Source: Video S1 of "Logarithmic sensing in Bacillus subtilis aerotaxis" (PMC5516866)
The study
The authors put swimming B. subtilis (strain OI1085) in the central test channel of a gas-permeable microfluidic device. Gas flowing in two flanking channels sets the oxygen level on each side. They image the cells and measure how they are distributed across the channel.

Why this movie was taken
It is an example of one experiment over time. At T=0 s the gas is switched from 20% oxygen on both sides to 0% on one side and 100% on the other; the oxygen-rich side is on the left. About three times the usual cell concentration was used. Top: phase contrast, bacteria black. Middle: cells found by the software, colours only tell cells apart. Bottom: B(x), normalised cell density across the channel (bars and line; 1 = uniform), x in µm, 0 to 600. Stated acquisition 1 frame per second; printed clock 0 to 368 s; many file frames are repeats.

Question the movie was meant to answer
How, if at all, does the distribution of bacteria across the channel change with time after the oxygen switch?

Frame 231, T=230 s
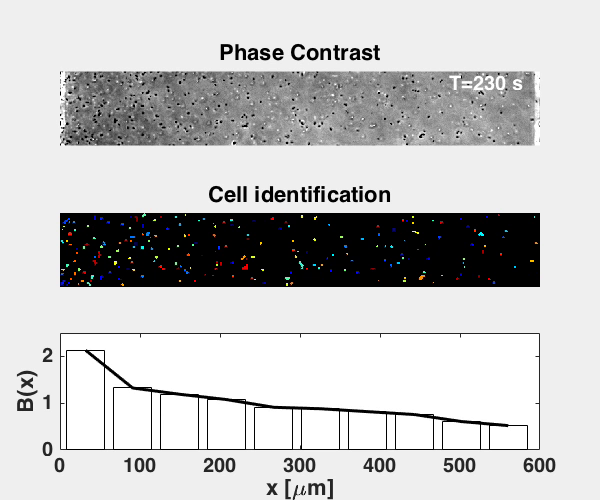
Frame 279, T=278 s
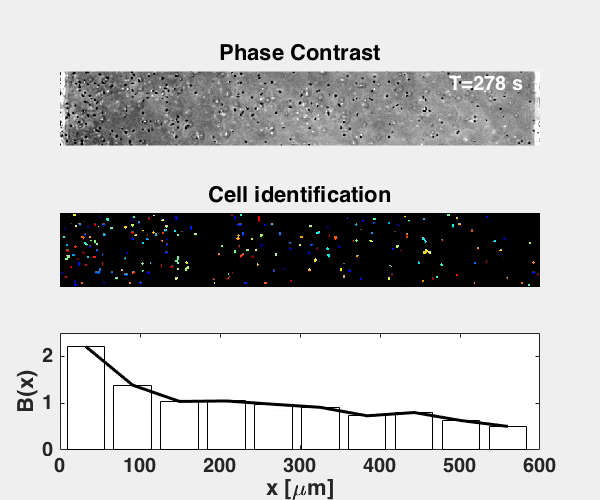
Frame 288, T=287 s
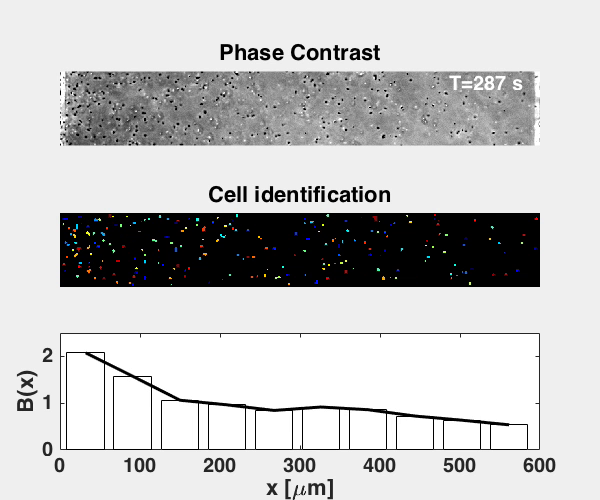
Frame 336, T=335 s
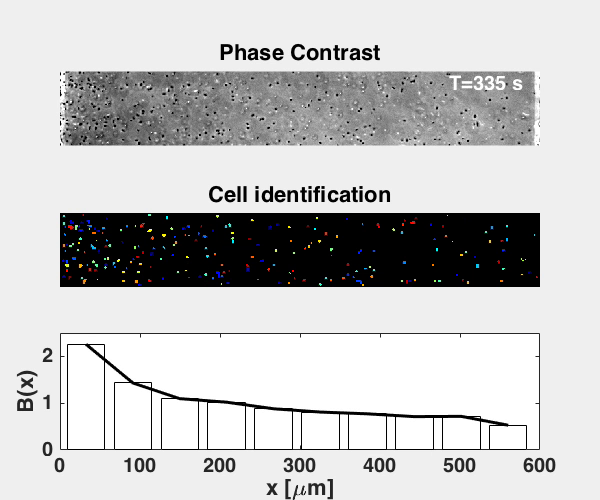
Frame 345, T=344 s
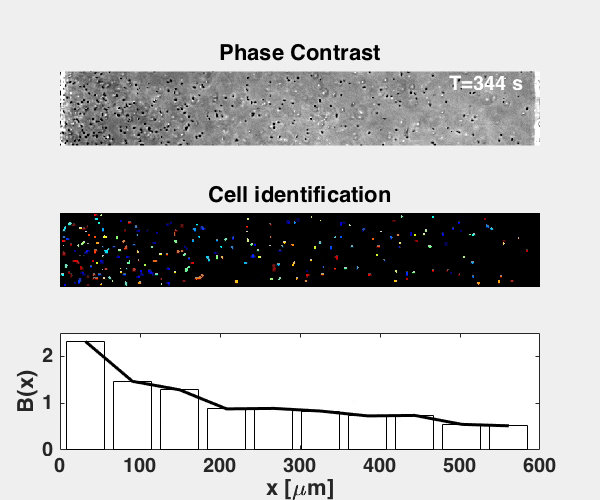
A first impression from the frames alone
The population is most steeply graded where oxygen should be highest, the opposite of simple fractional sensing in a straight gradient. Frames: late B(x) is convex. It falls from about 2.3 to 1.5, 1.2 and 0.9-1.0 over the first four zones, then only from about 0.83 to 0.5 across the remaining half. Known: if drift balances random swimming, the fractional slope of density reports run bias relative to spreading. Cells that sense fractional oxygen change in a linear gradient should be biased most near the 0% side. Inference: respiration by this triple-density culture may bend oxygen into a decay from the source. Fractional sensing of that profile would give a roughly exponential cell profile. Alternatives are a receptor range tuned to high oxygen, or slower swimming at high oxygen.

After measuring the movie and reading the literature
Bacteria's oxygen-side crowding starts from an uneven baseline
In one movie, swimming bacteria end up most steeply graded near the oxygen-rich wall, but much of that contrast was there when the gas was switched; what survives is that their drift is not strongest on the oxygen-poor side, and the movie cannot say whether it is even or stronger on the rich side.

First, what is missing: this is one experiment, with no uniform-oxygen control, no gas swap and no oxygen map. These are the tests the claim needs and none can be run here.

When Bacillus subtilis is given pure oxygen on one side and nitrogen on the other, it drifts toward oxygen. The first reader noticed that the final crowd is steepest beside the rich wall, where a cell sensing fractional change in a straight gradient should be least biased.

Seen: in 3 of 3 readouts the late profile is steeper on the rich side (4.7 v 1.7 per mm in B). Also seen: the profile is uneven at the switch, 1.27 at the rich wall and 0.90 near 200 µm. Dividing by that start leaves 2.9 v 1.4 in B and no difference in either count; a longer baseline restores a modest one. Fitting the whole time course, the excess is clear in 1 of 3 readouts. The crowd is still moving at the end, although the video note speaks of steady state.

I compared four drift laws on three readouts. Fractional sensing and the paper's own law did worse than even drift in 18 of 18 non-independent comparisons, some by little. That part of the reader's view stands for this movie. Whether drift is even or stronger on the rich side depends on what the starting pattern is. As a fixed multiplier, even drift wins 6 of 6; as real moving cells, rich-side drift wins 6 of 6; with a fitted multiplier the result is close and mixed. I lean to the multiplier because of uneven illumination and fixed dark objects at the wall. Against me, the software did not find a larger share of dark spots there.

Respiration, the reader's mechanism, is unlikely: at a rough 0.3 µM/s, using a remembered per-cell rate, oxygen stays nearly straight. It was not measured at this density.

The source paper's pooled 0%-100% curve is flat at the rich wall and nearly empty at the sink, unlike this movie, whose migration coefficient is 0.25 against about 0.42. Its Fig S11 example is convex too, gas unstated. The movie used triple density, a wider channel and, by my measure, had not settled. Each image is repeated three times, so its clock is uncertain.

I call the rich-side steepness mainly a starting-state artefact, about 55%. What is left is a mismatch between one movie and its paper, cause untested.

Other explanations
1. Drift truly stronger at high oxygen (receptor tuned high), ~20%. For: 6 of 6 when T=0 is treated as real cells, slightly better in B with fitted multiplier. Against: 0 of 6 with T=0 as multiplier; published 0%-100% profile flattens at the rich wall.
2. Non-responding cells adding a floor, ~12%, as a contributor. For: a 33% floor improves even drift from 0.052 to 0.047; B tails flatten. Against: published profile + 41% floor + baseline leaves zone 1 short by 0.28, rms 0.12. Fixed objects exceed chance by only ~5% over most of the channel, but 15-20% at 560-590 µm.
3. Respiration bends oxygen, ~4%. Estimated uptake ~0.3 µM/s (200 cells per frame, assumed 20 µm depth, remembered per-cell rate) leaves oxygen nearly straight; 10 µM/s with the paper's response gives slopes 0.6 v 2.7, wrong way. Not measured at triple density; combination with Keller-Segel not simulated.
4. Fractional or published finite-range log sensing in a straight gradient, with nothing else, ~4%: worse in 18 of 18.
5. Slower swimming at high oxygen, ~3%: supplement gives speed rising to ~1% O2 and D constant at 30-100%; untestable here.
6. Clock 3x slow: with the T=0 multiplier even drift still best (0.062 v 0.099 rich-tuned, 0.16, 0.25); with a flat baseline rich-tuned is best (0.074 v 0.089). Drift speed would change.

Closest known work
Nearest: PMC5516866 (opened), the source paper: same strain, gases and device type. Same: migration to the rich side. Different: its pooled 0%-100% curve is flat at the rich wall and its law puts most bias at the poor side. Left as new: only that this one dense, wide-channel, unsettled run does not follow that curve.
PMC5122458 (opened, passages): choanoflagellates in gas-channel microfluidics, log sensing inferred from population profiles, steady state not truly reached after a swap; other organism, no rich-side steepening in passages read.
PMC12806025 (opened, passages): B. subtilis bioconvection; no channel profile or uptake rate in passages read.
PMC6478840 (abstract only): E. coli differ in chemotactic sensitivity.

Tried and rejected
Respiration-curved oxygen; published law and Keller-Segel drift, with/without floor, baseline and a 3x shorter clock, repeated on three readouts; stuck cells as the whole floor; published profile plus non-responders. Detection by position: fraction of phase spots matched in the cell-ID panel is 0.61-0.72 early and 0.52-0.79 late, lowest at the sink end late; rich-wall detection was not higher than elsewhere (0.61, 0.66), which does not support over-detection there by the authors' software. Leaving D free made it run to my limit of 2000, so D is not identified. Speed by position not measurable.

